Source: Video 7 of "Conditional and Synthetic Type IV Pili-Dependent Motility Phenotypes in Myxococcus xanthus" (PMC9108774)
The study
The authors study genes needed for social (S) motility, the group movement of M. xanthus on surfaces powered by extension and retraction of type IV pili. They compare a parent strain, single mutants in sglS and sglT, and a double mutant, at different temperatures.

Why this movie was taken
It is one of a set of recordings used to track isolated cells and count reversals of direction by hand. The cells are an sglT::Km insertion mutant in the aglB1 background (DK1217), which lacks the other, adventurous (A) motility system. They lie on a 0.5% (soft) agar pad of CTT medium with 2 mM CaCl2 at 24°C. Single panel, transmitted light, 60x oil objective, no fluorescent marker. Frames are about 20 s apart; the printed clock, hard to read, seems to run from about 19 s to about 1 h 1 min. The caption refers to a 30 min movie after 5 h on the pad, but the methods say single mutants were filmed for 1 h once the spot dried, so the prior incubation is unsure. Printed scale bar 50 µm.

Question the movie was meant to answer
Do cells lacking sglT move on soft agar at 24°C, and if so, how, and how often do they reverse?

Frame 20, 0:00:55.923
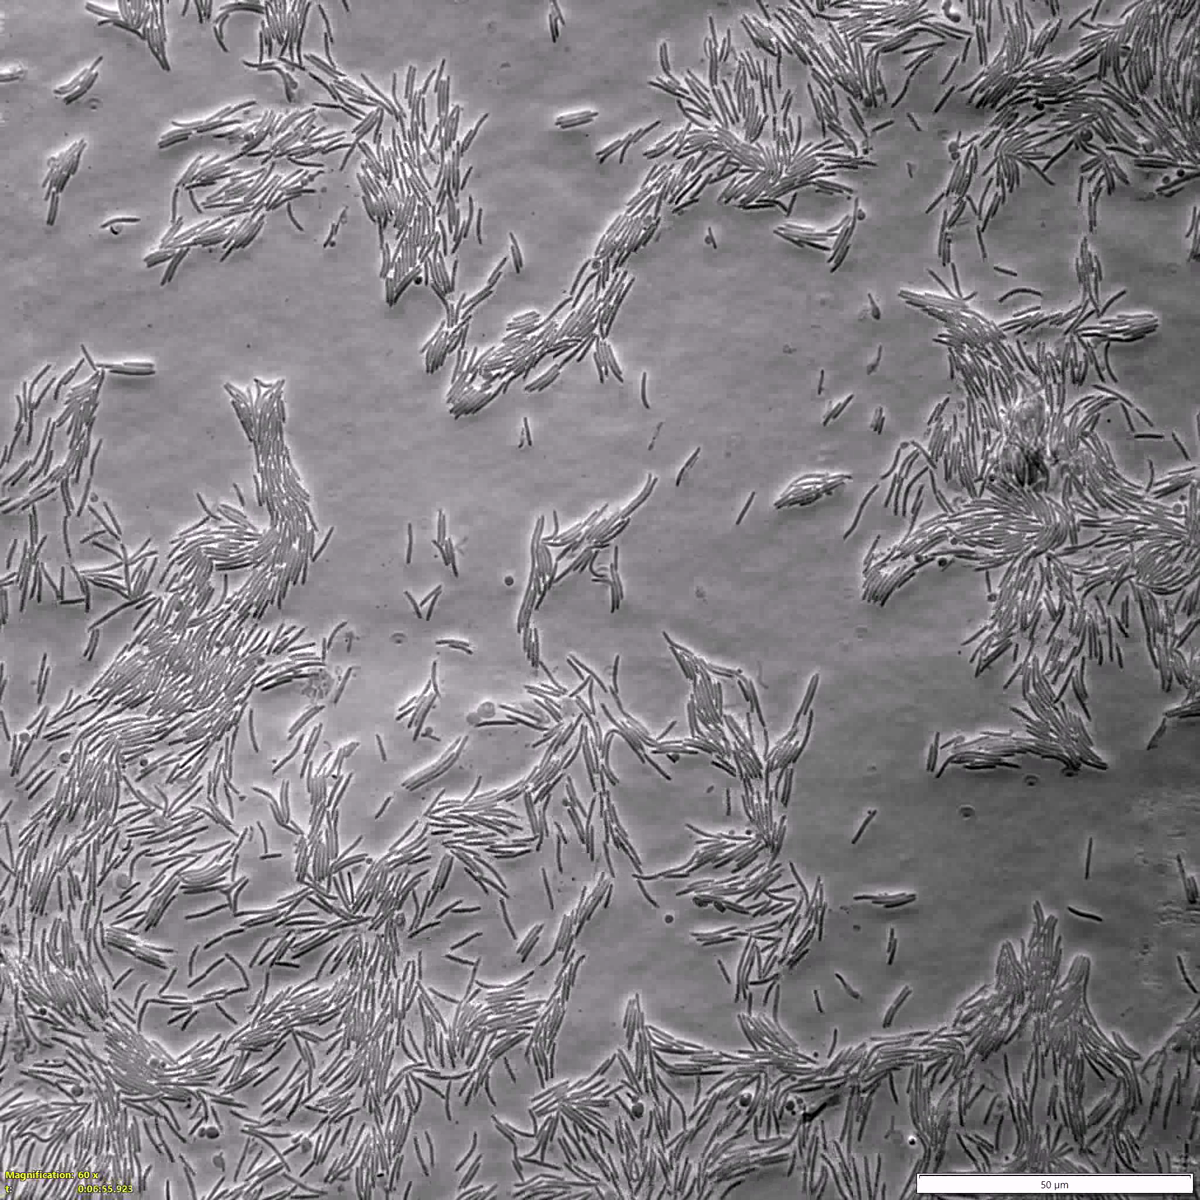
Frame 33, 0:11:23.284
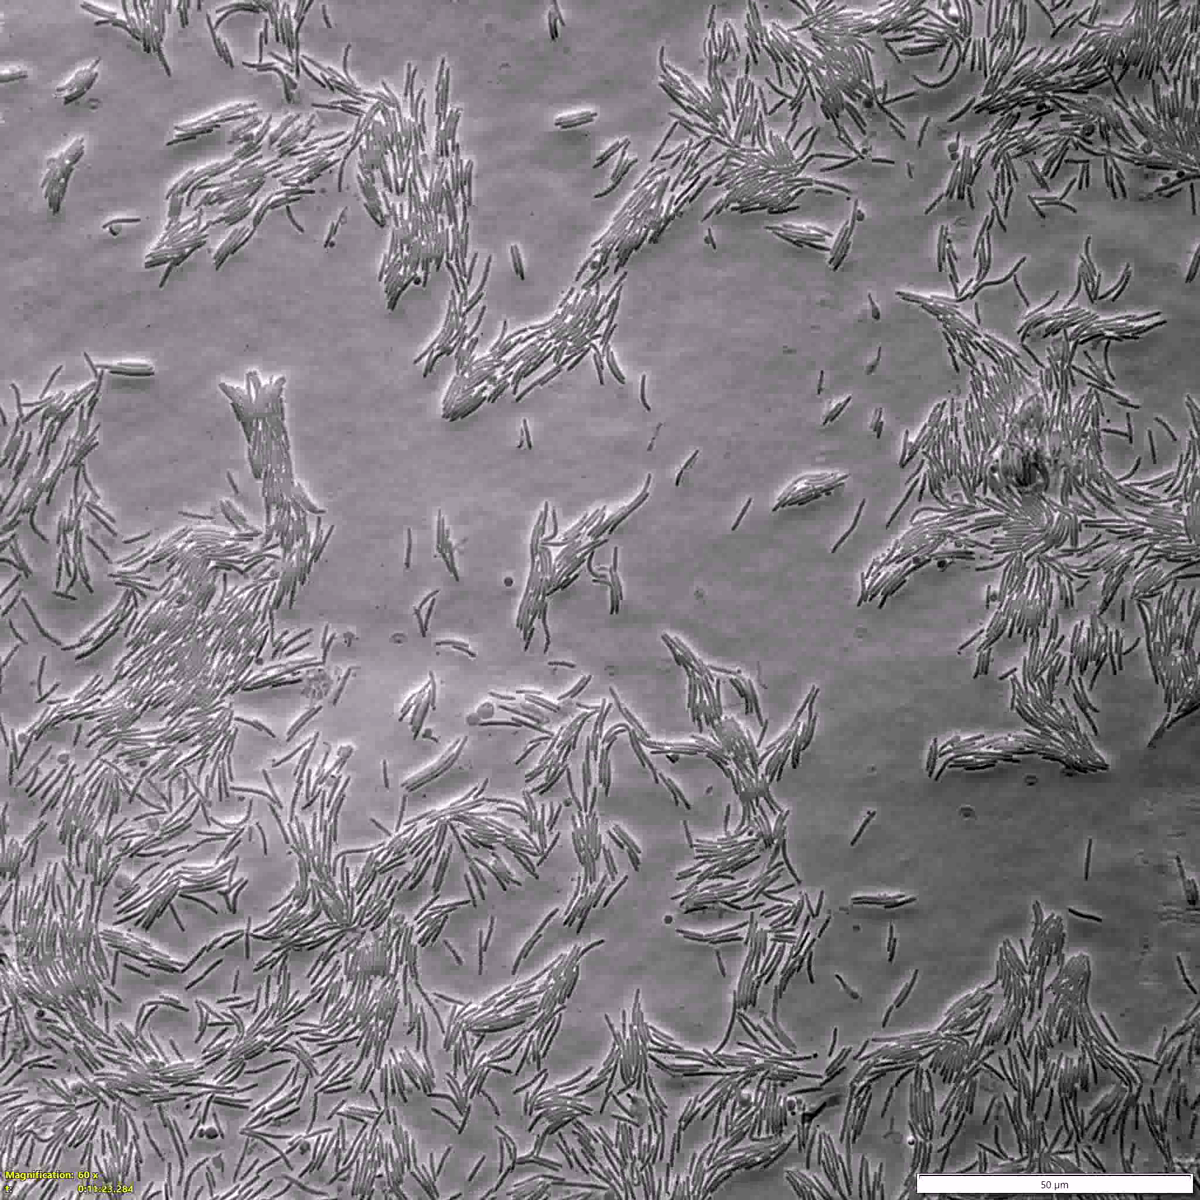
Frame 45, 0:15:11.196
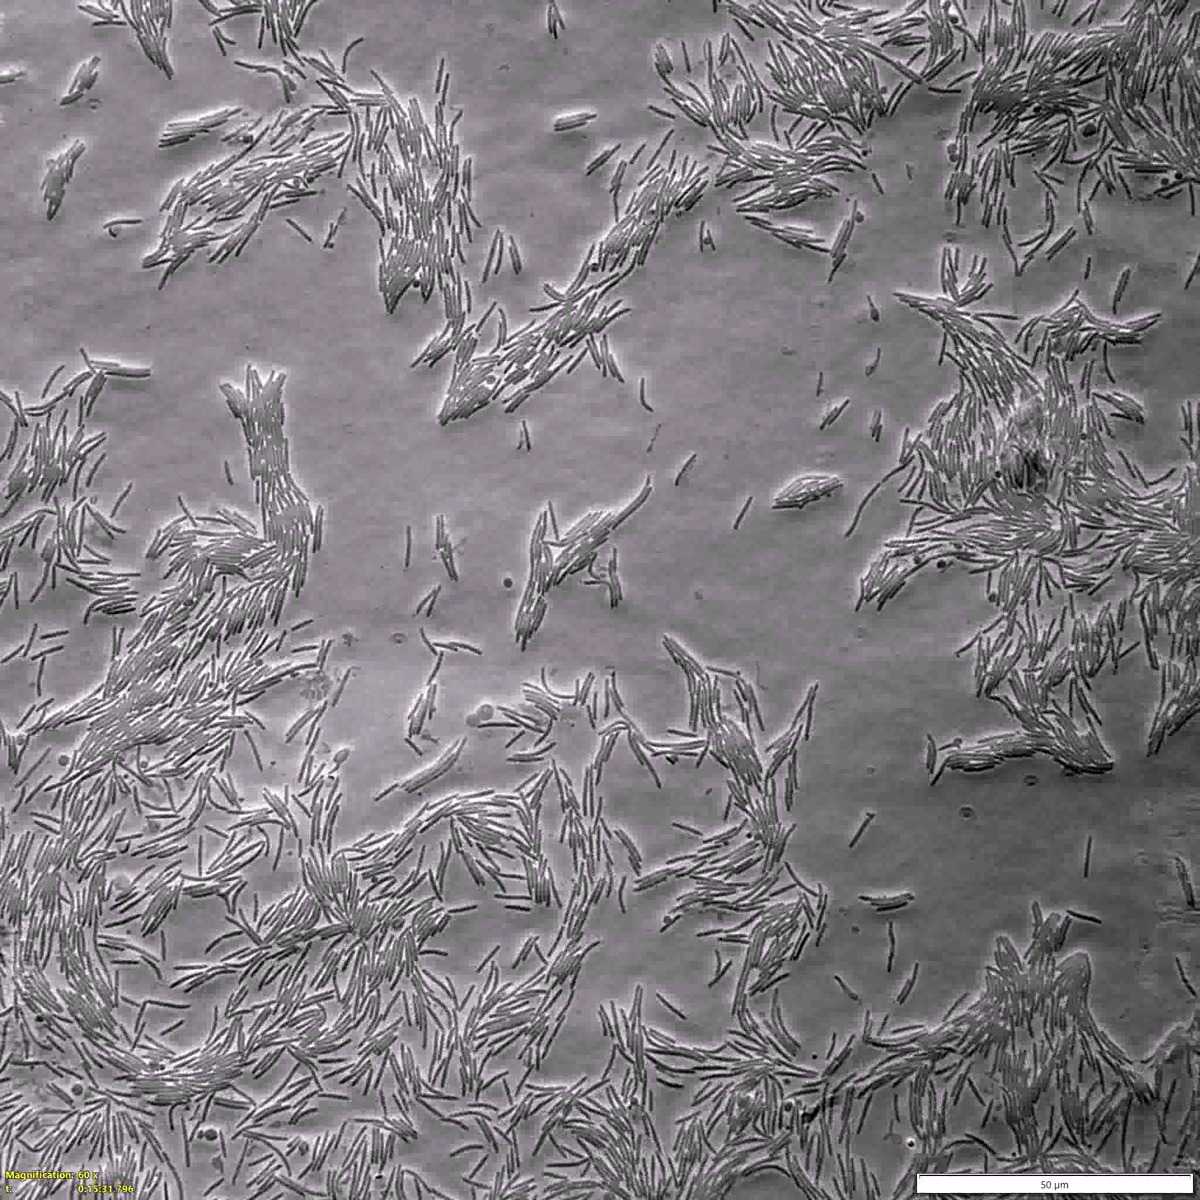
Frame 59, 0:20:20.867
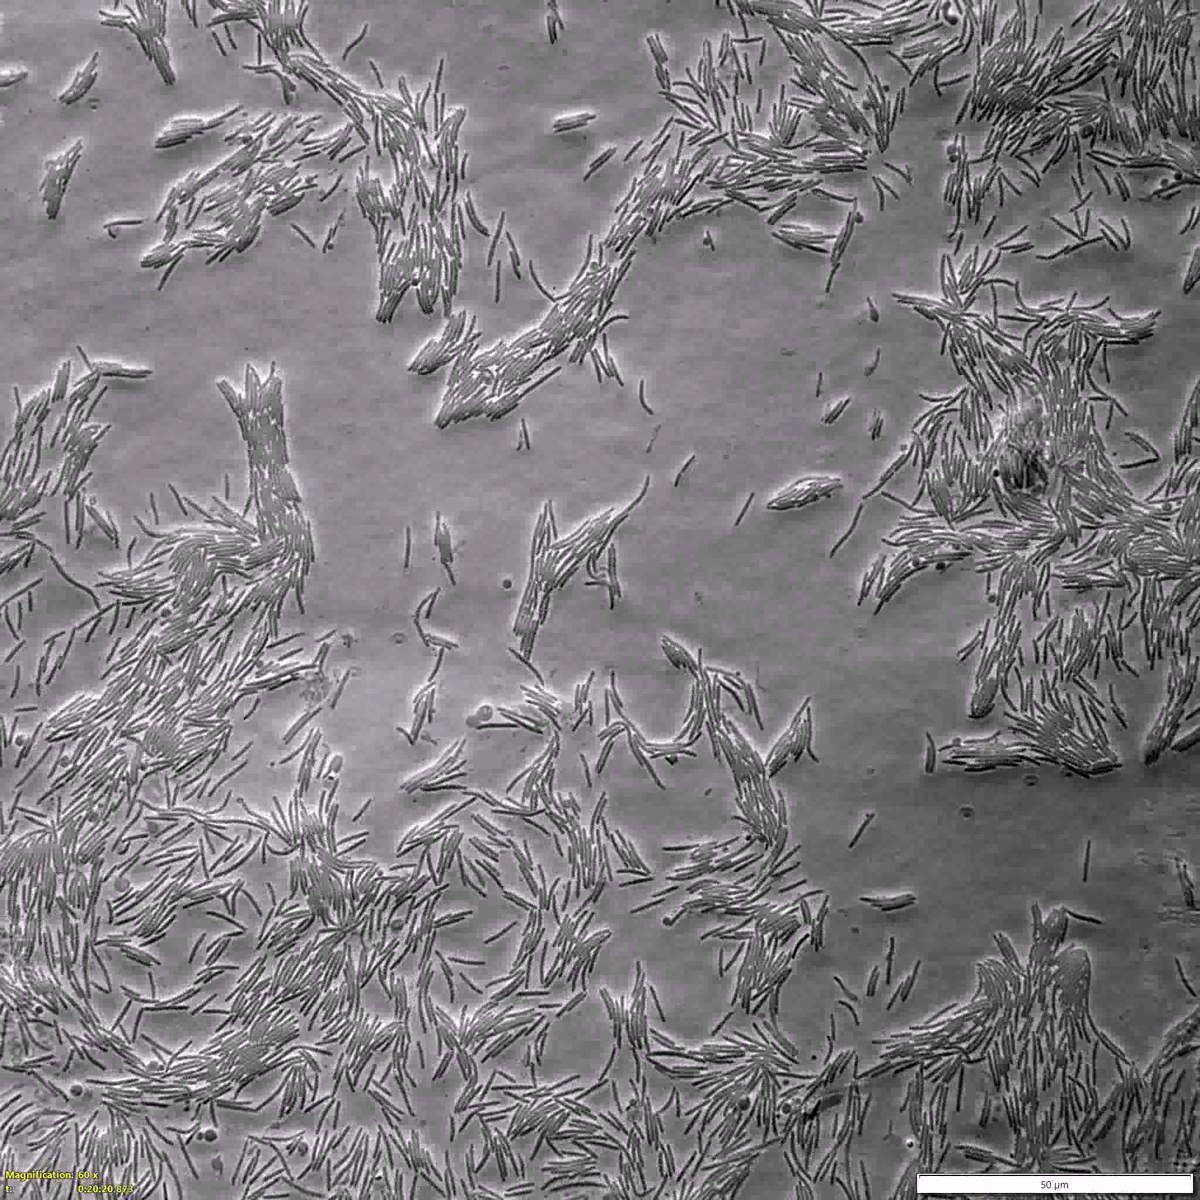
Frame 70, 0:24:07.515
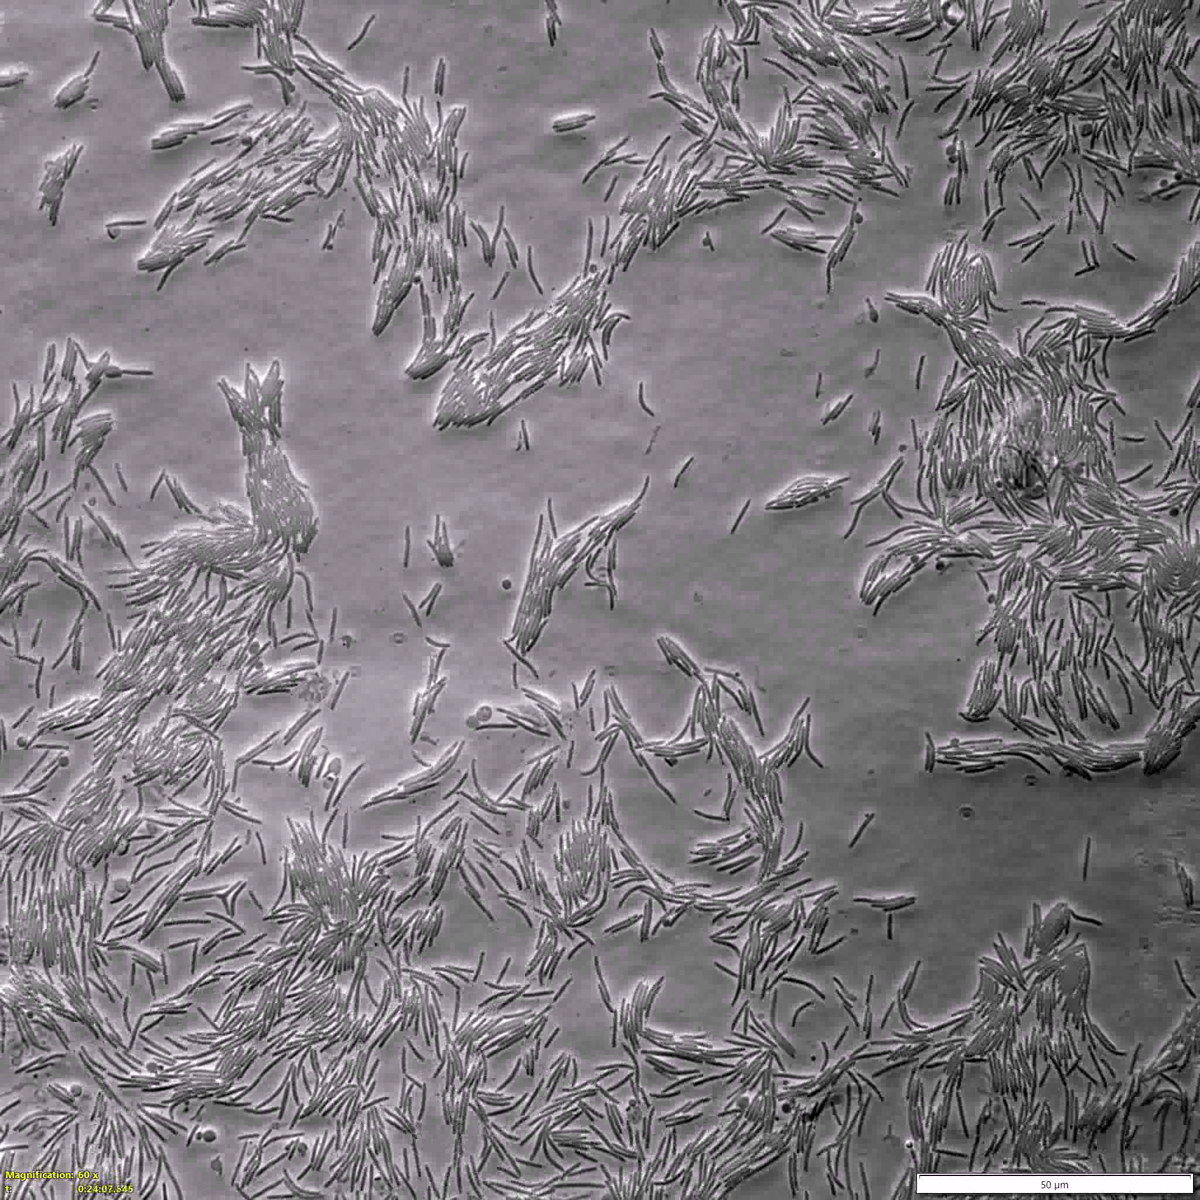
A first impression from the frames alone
A radiating hub keeps its place for most of the hour while its arms turn over. Seen: cells converge on a focus by about frame 11-16, and a radiating cluster stays near the same site to the end while streams, brushes and plumes around it form and dissolve. Small dark marks are visible at its core from around frame 111. Established: type IV pili can bind exopolysaccharide. Inference: deposited matrix, a raised or second layer of cells, or cells pulling on each other pole to pole could hold the focus. Individual cells cannot be followed through the core, so whether its members are replaced is unknown.

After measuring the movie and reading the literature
A star-shaped bacterial hub outlasts its cell pattern
In a crowd of moving bacteria, one spot where cells point inward like spokes stayed put for an hour while the pattern of cells there was replaced, but cell directions lasted about as long elsewhere in the crowd, so the spot need not be special.

Two tests went against my first reading and come first. Fixed specks do not generally attract radial foci: with strict detection 5 of 20 foci lie near a speck against about 4.7 expected, with permissive detection 5 of 19 against about 6.6. Looser dots give 13 of 20 against 9.2, and specks in Video 3 rank somewhat above chance, so a weak effect remains possible. And the hub's cell directions persist no more than usual: its ring ranks 0.60-0.70 among 400 rings in the moving area.

The observation itself holds. After drift removal, the radial focus stays within about 3.6 µm in 35 of 36 samples. It is there in frame 1, earlier than the reader said, and it is one of 2 long-lasting foci among 5 present at the start.

The hub is not one frozen lump. Core image correlation falls to 0.18 after 45 frames, against 0.71 for a stuck cell, and motion around it is two-way. The core does change more slowly than its arms. This is replacement of a pattern; no cell was followed, so full exchange of members is untested.

The simplest account is orientation memory: in a crowd of aligning rods, arriving cells adopt the direction of those already there, so a junction present at the start outlives the pattern that built it. Direction is retained (0.54 after 60 frames) while image pattern is lost, at the hub and in the moving area generally. That alignment is the cause is inferred. A speck visible at the hub centre in frames 1-3 keeps local anchoring possible in this one case; matrix or mutual pulling cannot be tested here.

Dark marks appear by eye from frame 99-104, and cells cross near the core late, suggesting tilt or a second layer. A darkness measure did not support this, and they come too late to have created the focus.

Foci of this form occur in 3 of 3 other motile movies, but only 1 of 15 start foci there lasts at one site. With one field per condition this says nothing about sglT. The paper does not describe hubs; I viewed Figures 2 and 4, Supplementary Figure 1 and Tables S1-S3. The nearest paper opened reports cell influx and layer formation at half-integer defects. What remains new is small: hour-long stability of a few radial foci, without a demonstrated cause.

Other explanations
1) Fixed speck on the agar as anchor: my leading reading before the test, now lowered. For: a dot at the hub centre in frames 1-3, dot-like through the movie (z 19.5; a time average of converging cells may add to this); Video 1 foci beside fixed bodies. In Video 3 specks score above random (mean rank 0.66-0.67). Against: specks do not generally attract foci. Permissive detector: mean rank 0.53, 0.51, 0.54, 0.50 in main, Videos 1, 3, 4 (0.5 = chance); 5 of 19 foci lie within 16 px of a speck against about 6.6 expected. Strict dots (z>6): 5 of 20 against about 4.7 expected; looser dots (z>4): 13 of 20 against about 9.2, not decisive. Detectors pick up hundreds of spots, including noise, and the permissive one found the visible dot (380,941) in only 1 of 20 frames, so a weak effect is not excluded. (380,941) has no focus of its own and hub (1040,544) shows no clear speck. 0.20.
2) Self-maintained focus through pole-to-pole pulling or deposited matrix: untestable here (no stain, no mutant lacking it). 0.20.
3) Second layer or tilted cells hold it: seen only about 100 frames after the focus, so not its origin; may help late. 0.10.
4) Stuck cells or drift: correlation and drift checks speak against it. 0.05.
A mutation effect is unsupported: both parent recordings and the sglS mutant show such foci.

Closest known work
Nearest opened: PMC11754464 (keyword passages). Same: M. xanthus cells flow into orientation defects (+1/2), where new layers form. Differs: dense layers and comet-shaped defects; here a radial focus in a sparse network of cells lacking A-motility. What is left as new is only the hour-long site stability of 2 of 5 radial foci. PMC11496945 (keyword passages): strings, streams, networks, droplets and layered mounds merge and dissolve; no fixed radial hub in the passages read. Not opened, search openings only: PMC12368150 (streams and jams), PMC8481357 (mobile Flavobacterium microcolonies), PMC4731782, PMC4565587.

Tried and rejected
Speck anchoring as a general rule: not supported (first attempt, a check, gave no output). My earlier figure of a 1% chance of a dot at the hub came from a selective detector; with broader detectors 21-42% of random moving points in this movie lie within 16 px of a speck. Exceptional direction persistence: not found. Uniqueness in the movie: rejected. Core darkness over time: no separation. Stuck core and drift: rejected. Mutant specificity: not supported. PMC3499129 could not be read.

